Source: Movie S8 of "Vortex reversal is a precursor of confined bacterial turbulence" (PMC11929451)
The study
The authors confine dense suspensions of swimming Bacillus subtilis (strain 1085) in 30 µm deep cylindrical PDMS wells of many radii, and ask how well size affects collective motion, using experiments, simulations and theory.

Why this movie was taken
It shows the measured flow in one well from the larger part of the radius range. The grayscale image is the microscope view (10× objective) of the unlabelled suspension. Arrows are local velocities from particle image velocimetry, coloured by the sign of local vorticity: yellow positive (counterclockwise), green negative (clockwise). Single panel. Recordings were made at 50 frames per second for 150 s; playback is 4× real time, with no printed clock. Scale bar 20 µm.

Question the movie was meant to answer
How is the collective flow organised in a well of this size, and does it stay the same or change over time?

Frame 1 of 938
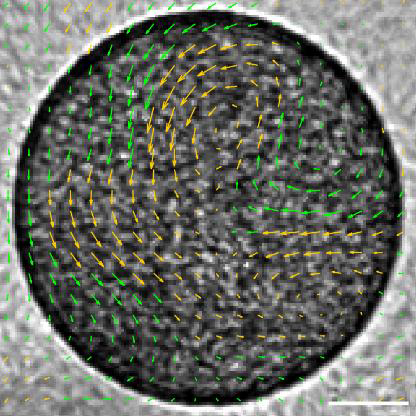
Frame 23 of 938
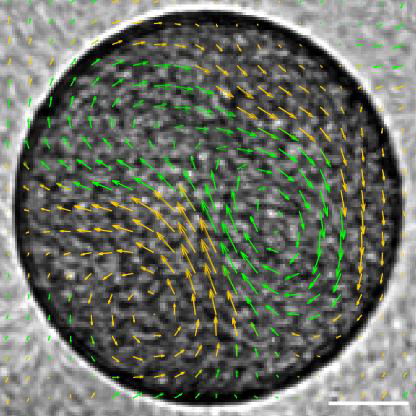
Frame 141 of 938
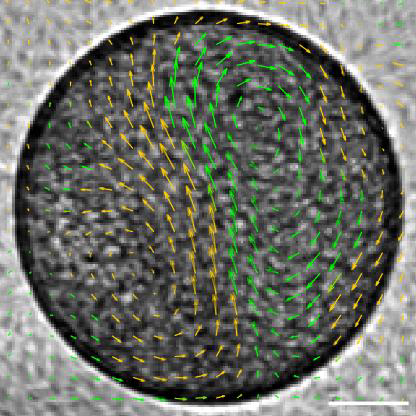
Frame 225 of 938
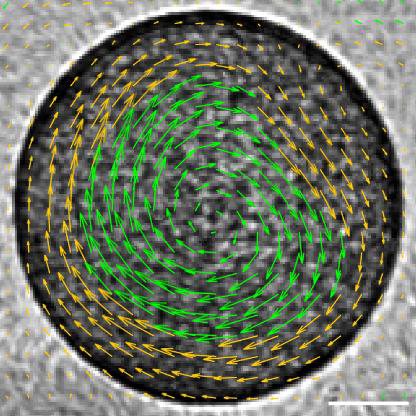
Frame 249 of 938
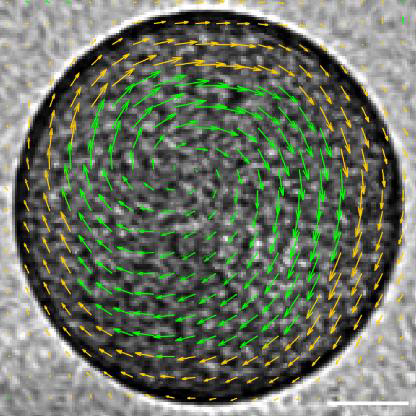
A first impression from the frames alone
Four-swirl state pulses: like-turning swirls join through the centre in turn, first one handedness, then the other. Seen in frames (notes for this interval): four alternating swirls persist while the two clockwise swirls join across the middle, then the two counterclockwise, then the clockwise again, each for about a second. Four-swirl patterns return near frames 307, 563, 789 and 839. Inference: this looks like a pulsating twofold flow mode with a small central rotation that flips sign, a state distinct from a reversing vortex and from disordered turbulence. Bending of aligned pusher cells working against wall-imposed circulation could drive it. Regularity is uncertain because the episodes are short and flow strength peaks unevenly.

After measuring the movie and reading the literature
Four-swirl pulsing is brief and already reported
In one round well of swimming bacteria, swirls briefly joined through the middle with one turning sense and then the other, but the paper already plots the four-swirl pulsing of these seconds, and across the well's 150 s this taking of turns was no more common than chance alignment would give.

What cannot be tested comes first: other wells of this radius, the full 50 fps data and cell orientation were unavailable, so everything below concerns one 48.8 um well and one turbulent well, and no cause is tested.

In this well Bacillus subtilis neither settle into one vortex nor hold four. The first reader picked seconds in which like-turning swirls seemed to connect through the middle, clockwise, counterclockwise, then clockwise, and proposed a distinct twofold state.

File sm07 is the same recording in real time with vorticity colours, placing the interval at about 4.5-8.5 s. Vorticity recovered from it and split into angular modes peaks where Fig. 1G peaks. So the paper already plots nearly all of this interval as its example of four-vortex pulsation.

The alternating centre is seen once here: clockwise near 4.8-5.0 s, counterclockwise near 7.3-7.6 s, clockwise from 8.1 s. The four swirls do not persist; two lobes remain at 6.2-6.4 and 7.0-7.3 s.

Counted over 150 s, 0 of 42 unbroken four-lobe episodes alternate twice, and 5 of 27 do if short gaps are bridged, against 4.7 expected by time shifts. The centre is no more likely to reverse across strong mode-2 peaks (0.39 of 28) than at any time (0.43). Mode 2 dominates 9.3% of samples, as independent modes (9.5%) and the turbulent well (9.5%) do. Four-lobe patterns occur as often as in recombined independent modes (0.371 against 0.370). Strong alternations are irregular (CV 0.90).

Some measurements lean the other way. Central vorticity and mode-2 amplitude are coherent at 0.11 Hz (p=0.013), and central vorticity has an excess near 0.22 Hz (p=0.017). Both tests are uncorrected, the turbulent well is positive on each at other frequencies, and 0.11 Hz is far slower than turns of about a second. In the turbulent well bridged double flips exceed the null (10 of 27 against 6.0, p=0.004), so full independence does not hold everywhere.

The simplest reading, inferred, is superposition: a four-lobe flow with some net rotation joins one like-signed pair, and a fluctuating mode 0 decides which. The paper's account, modes 1 and 2 in antiphase with mode 0 near zero in theory, was also not established over this 150 s record (correlation -0.08, p=0.10), though a cycle filling a quarter of it would be caught only 45% of the time. That is a caution from one well, not a contradiction.

A real short event, largely in the source paper, without support for a new rhythmic state.

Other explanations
1. Distinct n=2 state with a regular central rotation locked to it (first reader): about 5%. For: 0.11 Hz coherence and 0.22 Hz excess above. Against: 0 of 42 and 5 of 27 episodes as null, CV 0.90, no extra sign reversal across mode-2 peaks. The 0.11 Hz coherence (about 9 s) is far slower than the roughly 1 s turns claimed.

2. Deterministic n=1/n=2 antiphase cycle as in the paper's theory, n=0 suppressed, driving these seconds: about 8% as the main cause. For: m1-m2 correlation -0.38 in 0-8 s. Against: -0.08 over 150 s (p=0.10), that window ranks at the 18th percentile of all 8 s windows, and mode 0 is the largest mode in 48% of samples; at low mode 0 with a correct null p=0.13-0.19. No lagged minimum beyond null. Also seen: positive m1-m2 lag correlation of about 0.19 near -4.5 s, above the pointwise null band, unexplained. Positive control: pattern in 50% of the record detected 83%, in 25% only 45%, so an intermittent cycle is not excluded. The turbulent well gives equal or stronger negative correlation (-0.10, p=0.036; -0.26, p=0.024).

3. Display, splice or PIV artefact: about 2%. Two separately rendered movies agree and match the published curve; PIV and Gaussian filtering are broad and could merge small lobes.

4. Bending of pusher cells against wall circulation: untested; a proposed driver, not a competing description.

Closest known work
PMC11929451 (opened; source paper): nearest known. Same well and seconds, same four-swirl pulsing. It describes n=1/n=2 antiphase, not an alternating centre. Left as new: only the description of one alternating-centre sequence, which is no more than chance. PMC6203773 (opened, passages only): B. subtilis vortex lattices among pillars, neighbours alternating, vortices may flip; no isolated well or four-swirl pulsing in the passages read. PMC5095218 (abstract only): rotation oscillations in concentrated semen in an annulus. PMC12541401 (abstract only): confined E. coli spatial organisation.

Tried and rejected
Spectral peak against AR(1): positive also in the turbulent well, and the second half of the steady well also has its top peak at 0.22 Hz; not specific. m1 alone gave p=0.047 at 0.39 Hz, likewise uncorrected. m1-m2 at low mode 0 gave p=0.000-0.020 with a fixed mask: selection bias; with the mask recomputed p=0.126-0.186. |central vorticity| against mode-2 fraction (r=-0.32) is partly built in because fractions sum to one, so it is not used as support. |w0|-m2 coherence p=0.49. Positive controls: simulated mode 0 in sm17 oscillates clearly (autocorrelation -0.79 at 40, 0.58 at 80 frames); steady well is 99.8% mode-0 dominated. Limits: 0.28 s sampling, overlay colours rather than raw PIV, arbitrary thresholds (|w|>15, gap bridging), one four-vortex well.

